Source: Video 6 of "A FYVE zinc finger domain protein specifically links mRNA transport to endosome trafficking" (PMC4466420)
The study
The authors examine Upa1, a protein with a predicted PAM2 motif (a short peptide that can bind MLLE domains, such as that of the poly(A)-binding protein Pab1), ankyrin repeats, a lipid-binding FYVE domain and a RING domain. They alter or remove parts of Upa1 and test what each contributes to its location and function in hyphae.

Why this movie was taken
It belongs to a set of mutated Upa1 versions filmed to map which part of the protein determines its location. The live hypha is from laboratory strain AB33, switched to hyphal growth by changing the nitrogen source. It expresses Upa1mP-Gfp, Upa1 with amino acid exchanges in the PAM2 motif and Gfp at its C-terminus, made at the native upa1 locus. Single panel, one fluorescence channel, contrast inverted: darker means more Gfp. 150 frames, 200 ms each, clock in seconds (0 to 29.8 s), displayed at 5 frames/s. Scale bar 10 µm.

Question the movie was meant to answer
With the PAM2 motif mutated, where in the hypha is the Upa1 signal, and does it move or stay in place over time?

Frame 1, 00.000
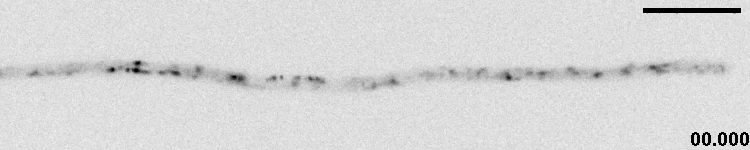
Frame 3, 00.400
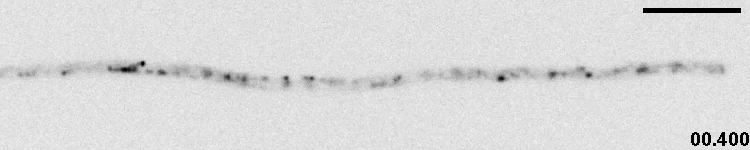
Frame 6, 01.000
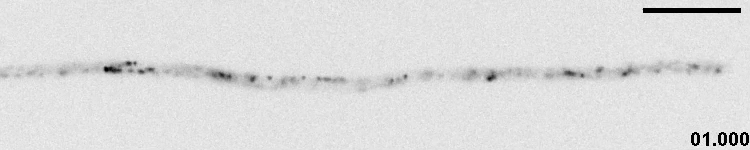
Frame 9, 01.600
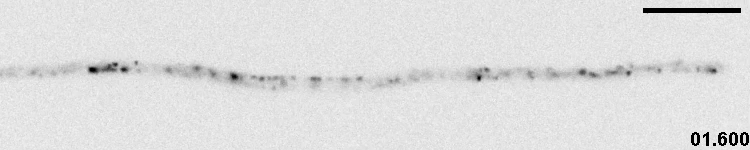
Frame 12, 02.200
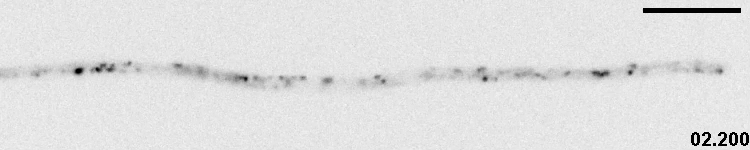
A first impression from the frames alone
One peripheral position is repeatedly occupied by resting carriers. In the sampled frames, a compact Upa1mP-Gfp spot at the same edge of the cell appears within about 1 µm of one position at 0 s, near it at 1.6-3.4 s, again at about 4-6.2 s, at 9.2-10.2 s, at 11.8 s and possibly at 13.6 s. Between these visits, groups run off in both directions. The notes treat these as separate pauses and do not compare their positions. Coincident positions across separate visits would suggest a fixed feature, such as a microtubule end, a track crossing, a membrane contact site or an organelle. Alternatively, one weak tethered carrier may never leave and is only joined by others. Chance is also possible because traffic is dense.

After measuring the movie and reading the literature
Endosomes stop thrice at one cell-edge spot
Three endosome stops in the first 10 seconds fell within about 0.1 micrometre of each other at the edge of one fungal hypha, but none was detected there in the next 20 seconds and stops across this hypha clustered no more than chance predicts, so a fixed stopping place is not shown, though a short-lived one is not ruled out.

The test that could name a cause, labelled microtubules or organelles filmed with Upa1, cannot be run here, so no cause is shown. The clustering test that a set of fixed stopping sites would need came out negative in this hypha.

Upa1 with a mutated PAM2 motif rides endosomes that run both ways, stop and turn. At full frame rate, three of the listed visits are real stops on the upper edge: frames 4-9, 20-28 and 44-50, at x=134.9, 135.0 and 135.6 px, a spread of about 70 nm. The other time points are a carrier 0.8 µm away, departing carriers, a full-speed passage and a passage on the opposite edge.

The three stops are not independent. The first carrier slips rearward and moves back as a second arrives from the other side. They leave together, turn about 2.8 µm away, and a carrier continuous with the group returns. That it is the same endosome is inference. The position is empty in frames 35-42, so no tethered carrier stays throughout.

In the remaining 20 s no stop was detected there, although about 7 carriers cross on the same edge and 17 on the other and the detector still finds 27 upper-edge pauses elsewhere. A lasting feature is unlikely.

Chance is a fair account. Across 145 pauses, same-edge pairs within 0.1 µm number 17 against 17.3 expected, and injected multi-site hotspots are recovered; a lone site of three would be harder to see. A triple this tight arises in about 40% of shuffles using all pauses.

Other measurements point the other way. Among bright pauses only, the triple has a 4-7% chance. Stops per arrival fall from 3 of 3-5 to 0 of 7, p=0.008-0.045. Both choices were made after seeing the data. In Video 7, 1 of 4 other movies, stop positions do recur beyond chance (26 pairs against 12.9, even without its static end structure), mostly among long pauses at one site; Video 1 is borderline, Videos 10 and 16 negative. A transient feature is therefore possible, but not shown.

The paper prints this hypha's kymograph in Figure 4-figure supplement 1G, with the stop and return visible and unmarked. In U. maydis, pausing before motor rebinding and reversal on antipolar bundles are established. Worm axons show repeated pausing at fixed positions, with at least five pauses required per site. What remains is a coincidence of three stops in one hypha.

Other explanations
1) Short-lived local feature (microtubule end, track crossing, contact site), about 28%. For: tight coincidence, use by carriers arriving from both sides, the early/late difference in stop rate, Video 7 recurrence. Against: no clustering across this hypha, dependent visits, one site only; needs labelled microtubules or organelles, which cannot be tested here. 2) Stable feature lasting the movie, under 5%: 0 detected stops in frames 52-150 with about 24 crossings. 3) One weak tethered carrier that never leaves: excluded as stated, because it slips 0.8 µm at frames 11-20 and the position is empty in frames 35-42; it may link visits one and two. 4) Imaging artefact: no drift, duplicate or bleaching cause seen, about 2%.

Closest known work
Nearest opened: PMC7873188 (passages read), C. elegans axons: vesicles repeatedly pause or pass at the same kymograph positions, taken as microtubule ends. Same: repeated stops at one position with others passing. Differs: at least 5 pauses and 10 traverses required per site; here 3 pauses. PMC4148197 (passages read), U. maydis: endosomes run on antipolar microtubule bundles, reverse by hopping or by binding dynein, and usually pause before rebinding a motor; this accounts for stops and turns without a fixed site. PMC4895713, PMC10662051 and PMC5176036: abstracts only. Left as new: only an unproven coincidence of three stop positions.

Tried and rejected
The first linking step (1.7 px) missed the third stop; relaxed to 2.5 px. The contrast crop was cut too low to show the upper edge and was not used. Triple p-values in a check are wrong where the observed count is zero; recomputed for all five movies. Explaining Video 7's excess by its static end structure alone was rejected: the excess survives its removal. Not run: labelled microtubules or organelles (no such movie), single-triple injection, Video 4 (benomyl) and Video 11 (FYVE and RING removed) were not opened.

